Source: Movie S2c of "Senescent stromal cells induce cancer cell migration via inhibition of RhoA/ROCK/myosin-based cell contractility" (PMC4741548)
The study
The authors collect serum-free medium conditioned by human fibroblasts made senescent with bleomycin (Sen CM), put it on T47D human breast cancer cells, and study cell shape, movement, cytoskeleton and contractility.

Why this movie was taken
It is part of the description of microtubule dynamics in cells exposed to Sen CM, which the authors sorted by shape into round and elongated; this file shows the elongated class. Cells were transfected with EB1-EGFP (green), which marks the plus ends of growing microtubules as small moving spots called comets, then kept in Sen CM for 24 h. Live confocal imaging, 60x oil objective, one frame per second for about 3 min; the printed clock runs from 00:00 to 02:55 min. Single panel, no scale bar given.

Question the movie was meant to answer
Where in the cell do EB1 comets appear, and in which directions do they travel?

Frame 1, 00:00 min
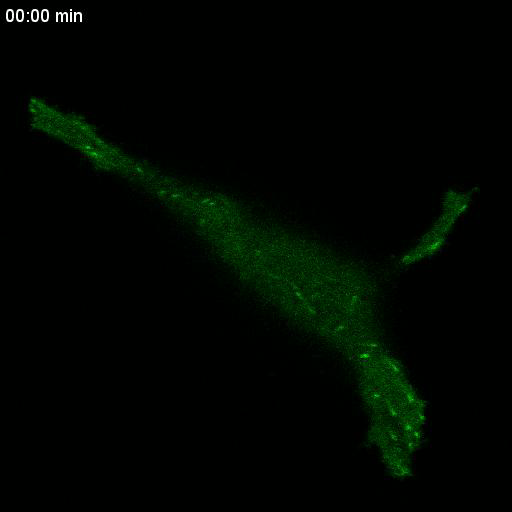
This T47D breast cancer cell has spent 24 h in senescent-fibroblast medium and is now spindle-shaped, with a long thin process at one end of the body, a broader process at the other, and a slender side process. The side process looks detached, but its connection to the body probably lies above or below the confocal plane.

Microtubules are polar tubulin polymers that grow mainly at their plus ends. EB1 binds the newly added, GTP-like tubulin there and is lost as GTP is hydrolysed, so each EB1-EGFP comet marks a microtubule that is growing, while paused and shrinking ones go unmarked. In many animal cells plus ends point outward from a centrosome, supporting transport and stabilising protrusions; the movie will test whether growth in this shape follows such an order.

At this moment microtubules are polymerising in all three processes, most densely in the broad one, where comets reach the margin and tip. Many comets lie along the long axis, as expected if the narrow processes guide microtubules, though a few at the neck of the broad process lie across it. The body shows fewer comets over a haze of mostly unbound EB1, partly because its thickness hides those out of focus. Travel direction needs later frames.

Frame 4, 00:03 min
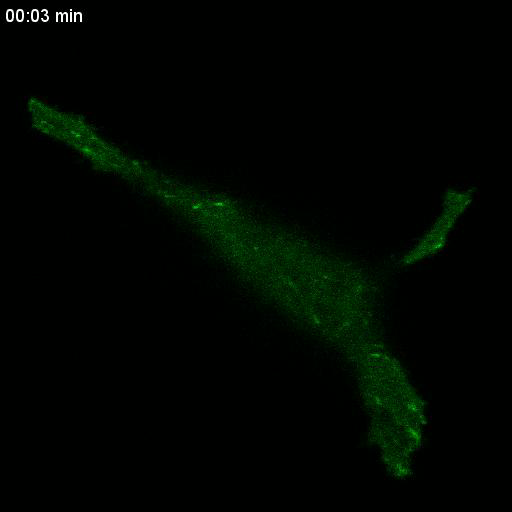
Microtubules are growing mainly outward in both end processes, but in mixed directions elsewhere. Along the broad process, several comets near the middle and outer margin move toward its tip, and comets in the thin process also advance distally. Such growth would give plus-end-out tracks for delivering cargo to the tips, although delivery is not seen here.

The body is less ordered. Two comets lying almost in line separate, one growing toward the thin process and the other toward the broad one, and another pair at the base of the thin process also diverges. At least some microtubules there are therefore antiparallel. Each pair might arise from nucleation between them, or from unrelated filaments that overlap; three seconds cannot decide.

At the neck of the broad process, a comet travels crosswise toward the flank facing the side process, confirming that not all growth follows the long axis. The cell outline holds steady, so polymerisation is renewing the array without visible protrusion.

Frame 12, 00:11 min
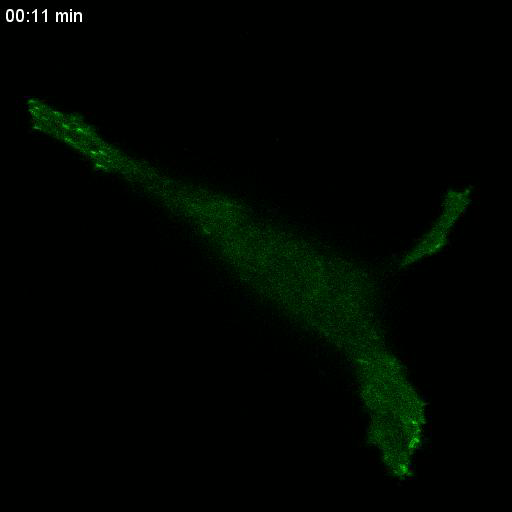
Microtubule growth is now seen mainly toward the ends of the cell. Comets have become numerous and sharp in the outer half of the thin process, up to its tip, and persist along the outer margin and tip of the broad one, while the body has almost none. Individual microtubules in the body probably stopped growing, but a slight focus shift could produce the same contrast.

Before fading, one body comet advanced toward the broad process, and one at the base of the thin process kept growing into the body for several seconds, so not every microtubule there points its plus end to the nearest tip. The crosswise comet at the neck moved closer to the flank and disappeared by 00:07, as expected if its microtubule paused or began shrinking near the cortex, though it may have left the plane.

The side process keeps a bright spot in the same place, so I was too confident about growth there. The tips have not visibly advanced.

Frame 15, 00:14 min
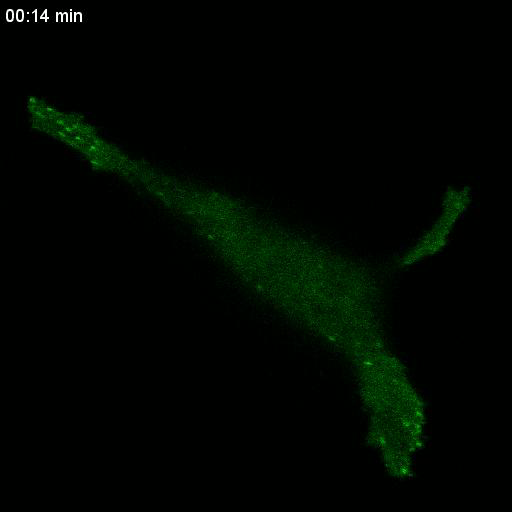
Microtubules are growing again in the body, but only along the flank opposite the side process. One comet there has advanced toward the broad process since 00:12, and another, at the base of the thin process, edges the same way, into the body. The rest of the thick body remains hazy, so the comets may simply show best where the cell is thin. I was too quick to suggest that body microtubules had stopped growing: their return within seconds fits normal turnover or a focus change equally well.

At the neck of the broad process, a new comet moves crosswise from that flank toward the interior, much like the earlier one. Such growth recurs, perhaps along a similar track or from a nearby minus-end site.

Comets in the thin process keep advancing distally, while the broad process keeps its margin and tip comets and gains one on the opposite flank. The side process's stationary spot has faded without travelling, so growth there remains unproven.

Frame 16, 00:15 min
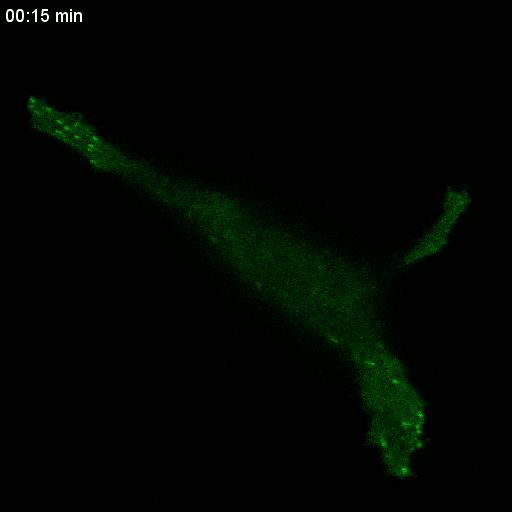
Microtubule growth continues along the same tracks, and the neck of the broad process still mixes two directions. The comet on the flank opposite the side process moves a short step along the edge toward the broad process. Just beyond it, the crosswise comet takes a similar step toward the interior, so both plus ends are still adding tubulin.

A third comet brightens inside the broad process, near the flank facing the side process, where only a faint patch lay a second ago. That microtubule may have resumed growth or been newly nucleated there, or its tip may have entered the focal plane; its direction is not yet clear.

Thin-process comets make small distal steps, and one near the opposite flank of the broad process edges tipward. The bright EB1 spot at the broad tip stays put, so I cannot count it as outward growth over this second.

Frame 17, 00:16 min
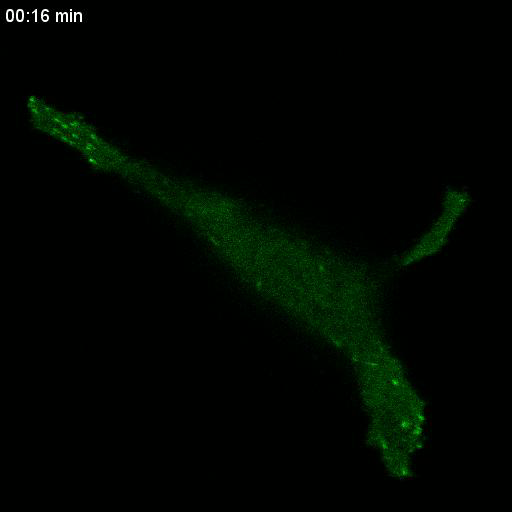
EB1 now also gathers at spots away from the tracks followed so far. One spot brightens inside the thick body, where there was only a faint patch, so growth there may not be confined to the flank opposite the side process. With the body haze also slightly brighter, a small focus change is as likely as a microtubule resuming growth.

Another spot appears on that flank at the neck of the broad process, just behind the crosswise comet. It may be a second microtubule starting along the same path, as a shared minus-end site would predict, but it has not yet shown any travel. The crosswise comet itself dims and stretches, its front barely advancing, perhaps as growth slows or the tip leaves focus.

The flank comet nearest the neck keeps moving toward the broad process, and several thin-process comets take similar distal steps. The spot near the flank facing the side process stays almost still, so its direction remains unknown.

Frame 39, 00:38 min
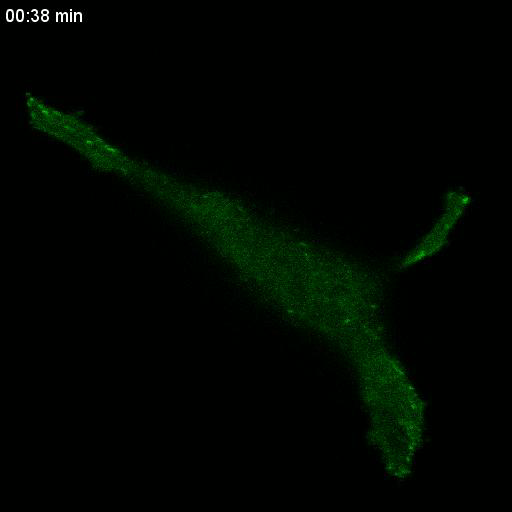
Microtubules are growing out of the thick body toward both ends of the cell. The body spot that appeared at 00:16, which I thought might be only a focus change, is a growing plus end: the same comet advances steadily toward the neck of the broad process until about 00:34. A long run like this, without obvious catastrophe (a switch to shrinkage), could carry body microtubules into a process as tracks for transport.

Other body comets travel the opposite way. From about 00:20 several advance toward the thin process, and one at its base grows into it between about 00:25 and 00:35. On the flank opposite the side process, a comet instead runs toward the broad process until about 00:26, so neighbouring tracks differ in polarity. In the broad process, comets line the flank facing the side process by 00:34, while the crosswise comets at the neck are gone.

The side process now shows directed growth, so my doubts about it were too strong. From about 00:24 bright comets set out from its base, and these and others farther along travel outward, so plus ends there point distally. The thin process keeps comets, but fewer sharp ones, and its tip begins to taper into a narrow point.

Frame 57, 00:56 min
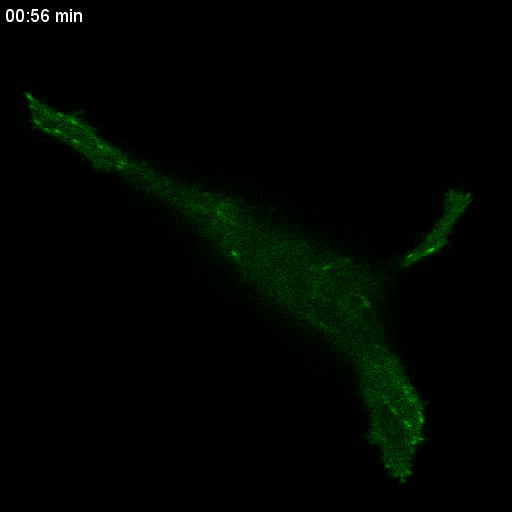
Microtubules in the body are now clearly growing both ways along the long axis. On the flank nearer the side process, one comet advances toward the thin process from about 00:38 to 00:50. Deeper in the body, another heads the same way from 00:44 to 00:53, while a comet starting close beside it near 00:48 grows toward the broad process, as does one on the opposite flank. A shorter one runs obliquely across the body. Oppositely directed growth from neighbouring sites could reflect a minus-end source there, perhaps a centrosome or Golgi, or simply overlapping antiparallel filaments.

The neck of the broad process is mixed too: from about 00:42 to 00:50 one comet grows from the facing flank toward the opposite one, while another creeps inward from that opposite flank. Farther out, order is greater, with a comet advancing tipward between 00:47 and 00:56 and others lining the facing margin.

The thin process regains some sharp comets along both margins. In the side process, comets keep travelling outward, one reaching the outer half and others starting from the base around 00:51. The cell's outline otherwise holds, but the thin process's tip now ends in a narrow, EB1-containing point, so polymerisation accompanies a small local extension without showing that it drives it.

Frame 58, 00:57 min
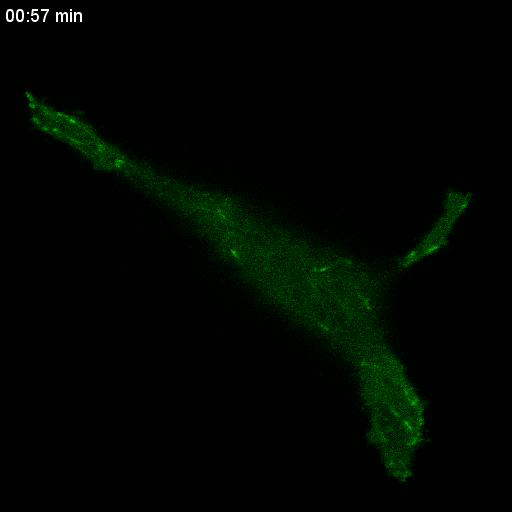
Microtubules in the body keep growing in opposite directions, now on the side facing the side process. One comet there takes a short step toward the thin process, while its neighbour nearer the neck steps toward the broad process. The body comets nearest the thin process edge toward it, as does distal growth farther out.

At the neck of the broad process, EB1 newly marks a faint crosswise streak starting at the flank opposite the side process, about where the crosswise comets appeared around 00:14. A persistent minus-end site or a reused track could explain this, but one frame gives no direction.

Comets inside the broad process and along its margin continue tipward. In the side process, two comets shift slightly outward; each step is barely larger than flicker, but it continues the outward runs already seen. A body comet on the flank opposite the side process brightens, perhaps only by entering focus.

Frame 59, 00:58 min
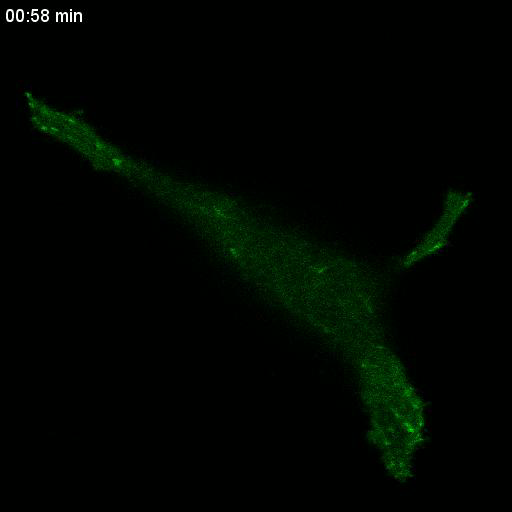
Microtubules in the body keep adding tubulin in opposite directions, and the split now follows position along the cell. Two comets near the base of the thin process, one of them on the flank opposite the side process, step toward that process. Nearer the neck, comets on both flanks step toward the broad process. This local pattern would suit a source of outward-growing microtubules between the two regions, though longer runs already showed mixed polarity.

Several body comets dim, and a faint one on the side facing the side process vanishes, perhaps through pausing or defocus. At the neck, the EB1 spot on the opposite flank brightens without advancing, so crosswise growth from there is still unproven at this moment; another short crosswise streak appears near the facing flank, direction unknown.

The brightest side-process comet shifts outward again, in line with the distal plus ends seen there since about 00:24.

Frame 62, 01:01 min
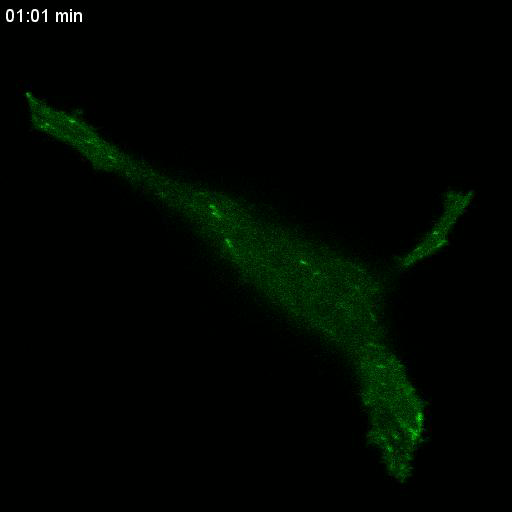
Microtubules at the neck of the broad process are now growing crosswise in both directions, so even this transverse set appears antiparallel. One comet appears just inward of the spot on the flank opposite the side process and takes a small step farther inward while the flank spot fades, giving the crosswise growth I called unproven some support. The short streak near the facing flank moves the other way. A single local minus-end source would not easily explain both.

Body growth still splits along the cell. Comets near the base of the thin process advance toward it, while those on both flanks nearer the neck advance toward the broad process. However, deep in the body, a comet appears at 01:00 and steps toward the thin process, so the two populations may overlap.

In the broad process, two plus ends converge on the margin facing the side process, which could guide or halt them, yet that edge does not visibly advance. Thin-process comets keep moving distally, and one side-process comet again edges outward.

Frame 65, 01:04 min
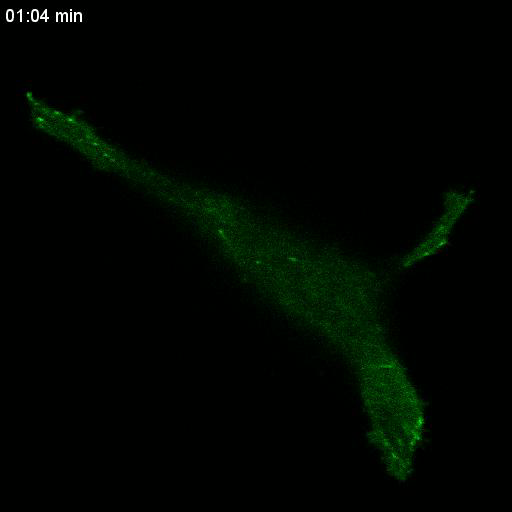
A microtubule is growing right across the neck of the broad process, from the flank opposite the side process toward the facing one. Its plus end advances in small steps until 01:04, when EB1 also weakly marks a thin line behind it, nearly spanning the neck. That line may be the older lattice, which EB1 can weakly bind (PMC2761489), briefly lying within the focal plane; if so, this microtubule starts near the opposite flank. The second crosswise streak, which moved the other way, fades by about 01:03, but its earlier run was long enough to keep antiparallel growth at the neck likely.

In the body, the deep comet keeps moving toward the thin process, as does one on the opposite flank. This supports overlap of the two populations over a clean split by position. The deep comet's neighbour and a pair at the thin process's base fade, through pausing or defocus.

Thin-process comets still move mainly distally. The brightest side-process spot barely moves, as if that plus end has paused, while a fainter comet along the other edge of that process continues outward.

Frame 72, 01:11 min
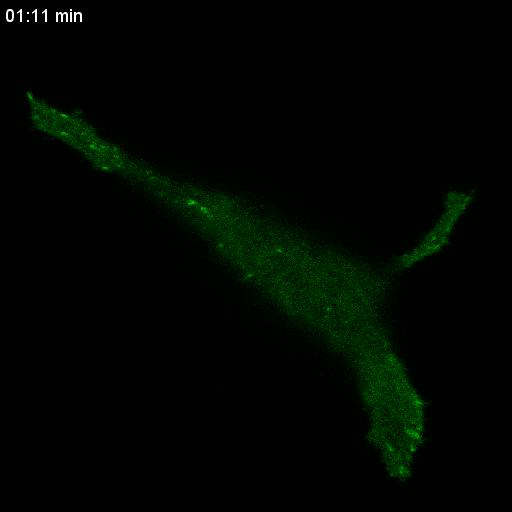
Microtubules in the body keep lengthening toward the thin process, and one is now close to entering it. The plus end on the flank opposite the side process advances steadily throughout the interval, behind a second comet, clear from 01:08, that moves the same way. By 01:11 the two lie nearly in line at the base of the thin process, perhaps following a shared track or simply funnelled by the narrowing cell. The deep comet also continues in this direction, so its long run reflects sustained polymerisation. Its neighbour is still visible until 01:09 but does not travel, so I was too quick to call it faded, and it cannot be counted as growth.

At the neck of the broad process, the crosswise plus end reaches the facing flank around 01:06 and is essentially gone by 01:09. This second loss near the cortex suggests pausing or catastrophe there, although exit from focus remains possible.

Within the thin process itself, one comet in the inner half grows back toward the body while those beside it advance distally, the first clear exception to plus-end-out order there. In the side process, comets dim but two still travel outward. The thin process's tip keeps its narrow, EB1-containing point without lengthening further.

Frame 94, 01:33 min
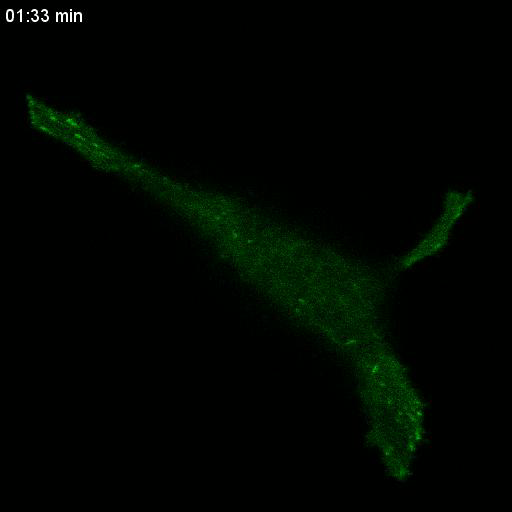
Microtubules at the neck of the broad process grow inward from both flanks. From the flank opposite the side process, one plus end crosses from about 01:15, nearing the facing flank by 01:22 to 01:26. A second starts close by around 01:18 and runs obliquely into the process, and a third, slightly nearer the body, sets off at 01:29. From the facing flank, another, clear by 01:27, grows obliquely the other way and is about midway at 01:33. Recurrence on one flank could reflect a minus-end source or reused tracks there, but the opposed comet confirms antiparallel tracks at the neck.

Along the facing margin, another comet runs steadily tipward from 01:15 to 01:26, so transverse and longitudinal growth meet there.

In the body, one microtubule grows obliquely inward from the opposite flank while another, deeper, grows toward that flank until about 01:22. Mixed polarity therefore extends to oblique tracks too.

The side process shows repeated outward runs from its inner half. The thin process keeps sharp comets out to its tip, whose narrow point lengthens from about 01:15 to 01:24 and then draws back, though a focus change could exaggerate this.

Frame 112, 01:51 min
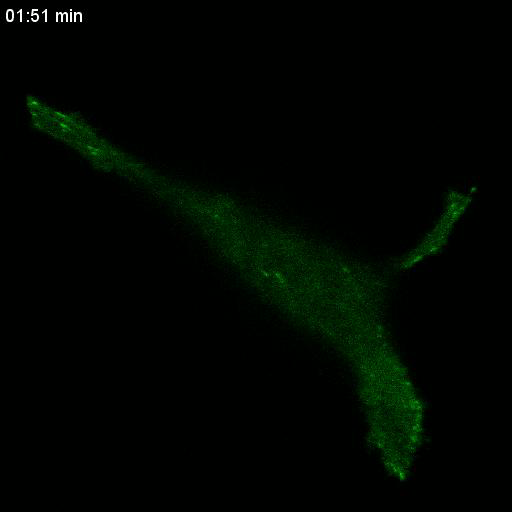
Two microtubule plus ends grow one after the other along almost the same path through the body, both toward the thin process. The first advances from 01:33 to 01:42. The second starts close behind it and by 01:51 has reached nearly the spot the first held at 01:42. This could reflect a persistent minus-end source, or a newer microtubule growing along an older one.

Until about 01:39, another comet grows in from the base of the thin process toward the first. Converging plus ends are hard to explain by one source between them, so my earlier idea of a source between outward-growing populations cannot account for the whole array. A comet growing inward within the inner thin process, until about 01:40, is a second such exception to outward order.

At the neck, the latest crosswise comet passes midway by 01:36 and is gone by 01:39, through catastrophe, pausing or defocus. The oblique comet that came from the facing flank meanwhile reaches the flank opposite the side process by 01:42, so growth does not favour only the facing margin.

In the side process, a comet runs outward from near the middle between 01:36 and 01:50, and new ones leave the base from 01:42. From about 01:45 a fine, filopodium-like strand carrying an EB1-EGFP spot extends beyond its tip; the spot may be a plus end or simply cytoplasm.

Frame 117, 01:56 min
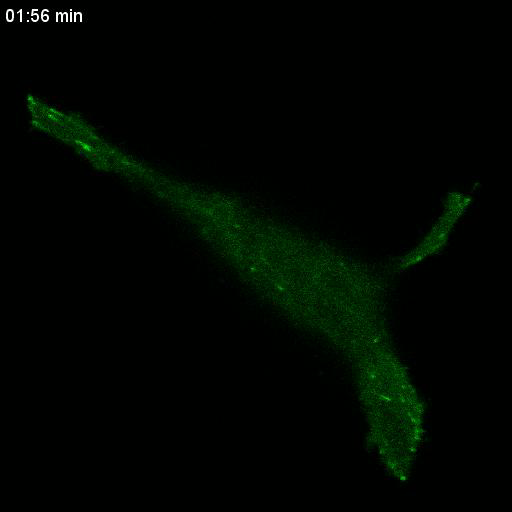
Two microtubules in the body are growing past each other, the most direct evidence so far that neighbouring tracks there are antiparallel. Of the two close comets at 01:51, the one nearer the thin process advances steadily toward the broad process until 01:56. The other, the second comet of the shared path, continues toward the thin process and blurs out by about 01:55. A spot farther toward the thin process, sharp from 01:55, does not move and may be a different plus end.

Growth into the broad process also continues. One comet advances along its facing flank, while another, from 01:53, starts near the opposite flank and grows obliquely inward across the process, resembling the earlier oblique runs.

Plus ends in the thin process keep moving distally, its brightest comet in small steps. In the side process, the basal comet and others farther out all travel outward, good evidence for distal plus ends. Beyond its tip, the EB1-EGFP spot on the fine strand moves slightly farther out.

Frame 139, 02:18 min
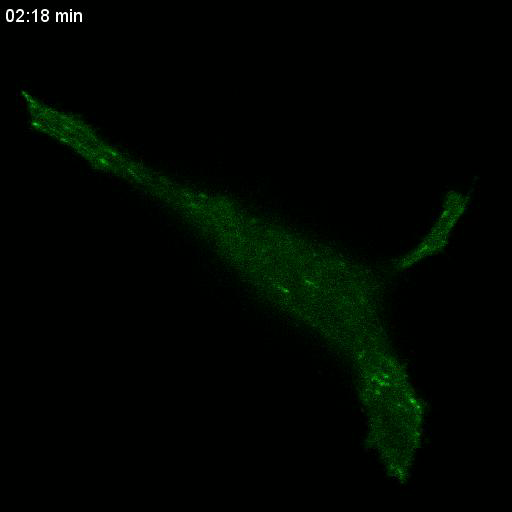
Microtubules at the neck of the broad process grow in from both flanks and meet. The oblique plus end seen in the process at 01:56 reaches the facing margin by about 02:03. From about 02:04 one comet grows inward from the facing flank and, from 02:06, another from the opposite flank. They converge around 02:12 and give way to a cluster of several short, differently oriented comets. At least two of these plus ends therefore arrived from elsewhere; the extra ones may be new or rescued microtubules, or a bundle entering focus. Along the facing margin, a comet moves tipward from 02:11 to 02:18.

In the body, the comet growing toward the broad process fades after 02:00. From about 02:06 one comet grows from near the facing flank toward the thin process, and from 02:12 another grows toward the broad process on a neighbouring track, again showing antiparallel microtubules.

A basal comet in the side process travels outward from 01:56 to 02:03, and another sets out by about 02:07, while the fine strand beyond its tip persists. In the inner thin process, one comet grows inward from 02:08. The thin process's tip again lengthens into a narrow, EB1-containing point. Growing microtubules may support this extension, but actin could drive it, and a focus change could exaggerate it.

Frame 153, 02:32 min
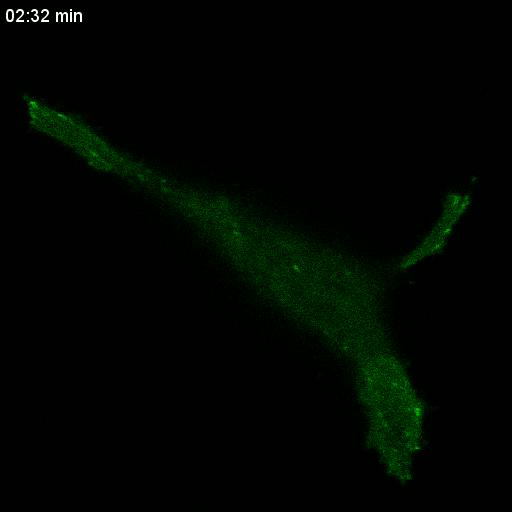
Microtubules in the neck of the broad process are spreading apart, which resolves part of the cluster seen at 02:18. From 02:20 one plus end grows obliquely to the flank opposite the side process, where its comet fades by about 02:27. Others head for the facing margin, and one grows more directly tipward. Because plus ends from both flanks had met here, part of this fan is probably microtubules crossing and continuing on their way. The additional comets leave room for new or rescued microtubules, so a shared minus-end region is possible but not required.

In the body, the 02:18 pair keep growing in opposite directions until about 02:20. From about 02:27, the traceable comets instead make small steps toward the thin process.

In that process, several comets crowd side by side near the tip from 02:25 to 02:30, then thin out, as expected if microtubules stop growing at the end. The narrow point dims and draws back slightly, so its extension was not sustained. In the side process, comets run outward through the outer half and reach the tip, again with plus ends pointing distally.

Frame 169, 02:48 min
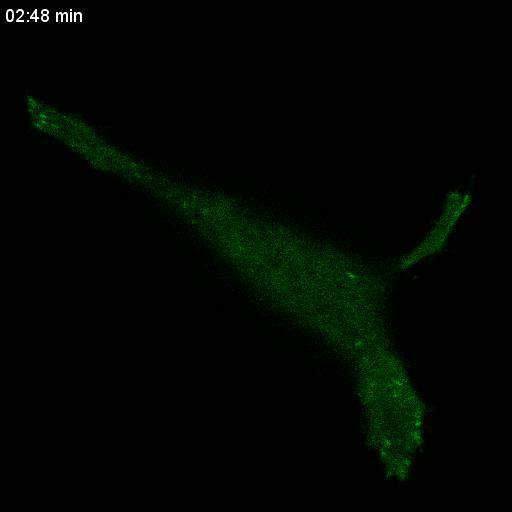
Microtubules near the opposite flank of the broad process's neck diverge again, close to where they spread after 02:18. EB1 gathers there by 02:35 and resolves into two comets: one reaches the flank by 02:40 and is gone by 02:43, while the other grows tipward until 02:43. A faint comet moving tipward along this flank just before the gathering may have supplied one of them. A local minus-end source or repeated rescue could therefore contribute, but passing microtubules may explain part of it.

Slightly nearer the body, another plus end creeps crosswise inward from that flank between 02:40 and 02:48. A brighter comet starting farther inward at 02:43 grows obliquely toward the facing margin, where other comets persist.

In the body, one comet continues toward the thin process until about 02:37. By 02:45 a different microtubule is growing near the side process's base, where it makes a short advance toward the facing flank, though its entry into the side process is not seen.

The thin process keeps comets at its tip without extending. In the side process, a comet runs outward along one edge to the tip by about 02:45, after which most sharp comets there are gone, as expected if plus ends stop growing at the end, though defocus is possible.

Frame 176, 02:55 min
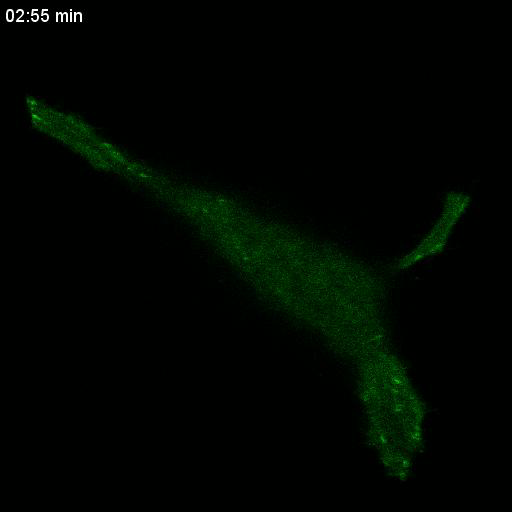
At the neck of the broad process, a microtubule makes one more sustained crosswise run. The plus end that was creeping inward at 02:48 advances nearly to the facing flank by 02:55, dimming near the end. Inside the process, a comet first clear at 02:50 grows obliquely toward the facing margin, and two others make slower, roughly tipward steps.

The body comet near the side process's base barely moves and is gone by 02:52, so it gives no evidence of supplying that process. On the opposite flank of the body, another comet edges toward the broad process. EB1 returns at the side process's base and shifts outward, like the earlier runs there.

Sharp comets reappear along the inner thin process, while one at its tip reaches the edge and stalls without pushing it forward. Over the whole movie, growth is predominantly distal in the thin and side processes, with a few inward comets in the inner thin process; it is largely tipward or toward the margins in the outer broad process, and mixed in the body and neck. This turnover renews the elongated cell's array, with only transient extensions at the tips.

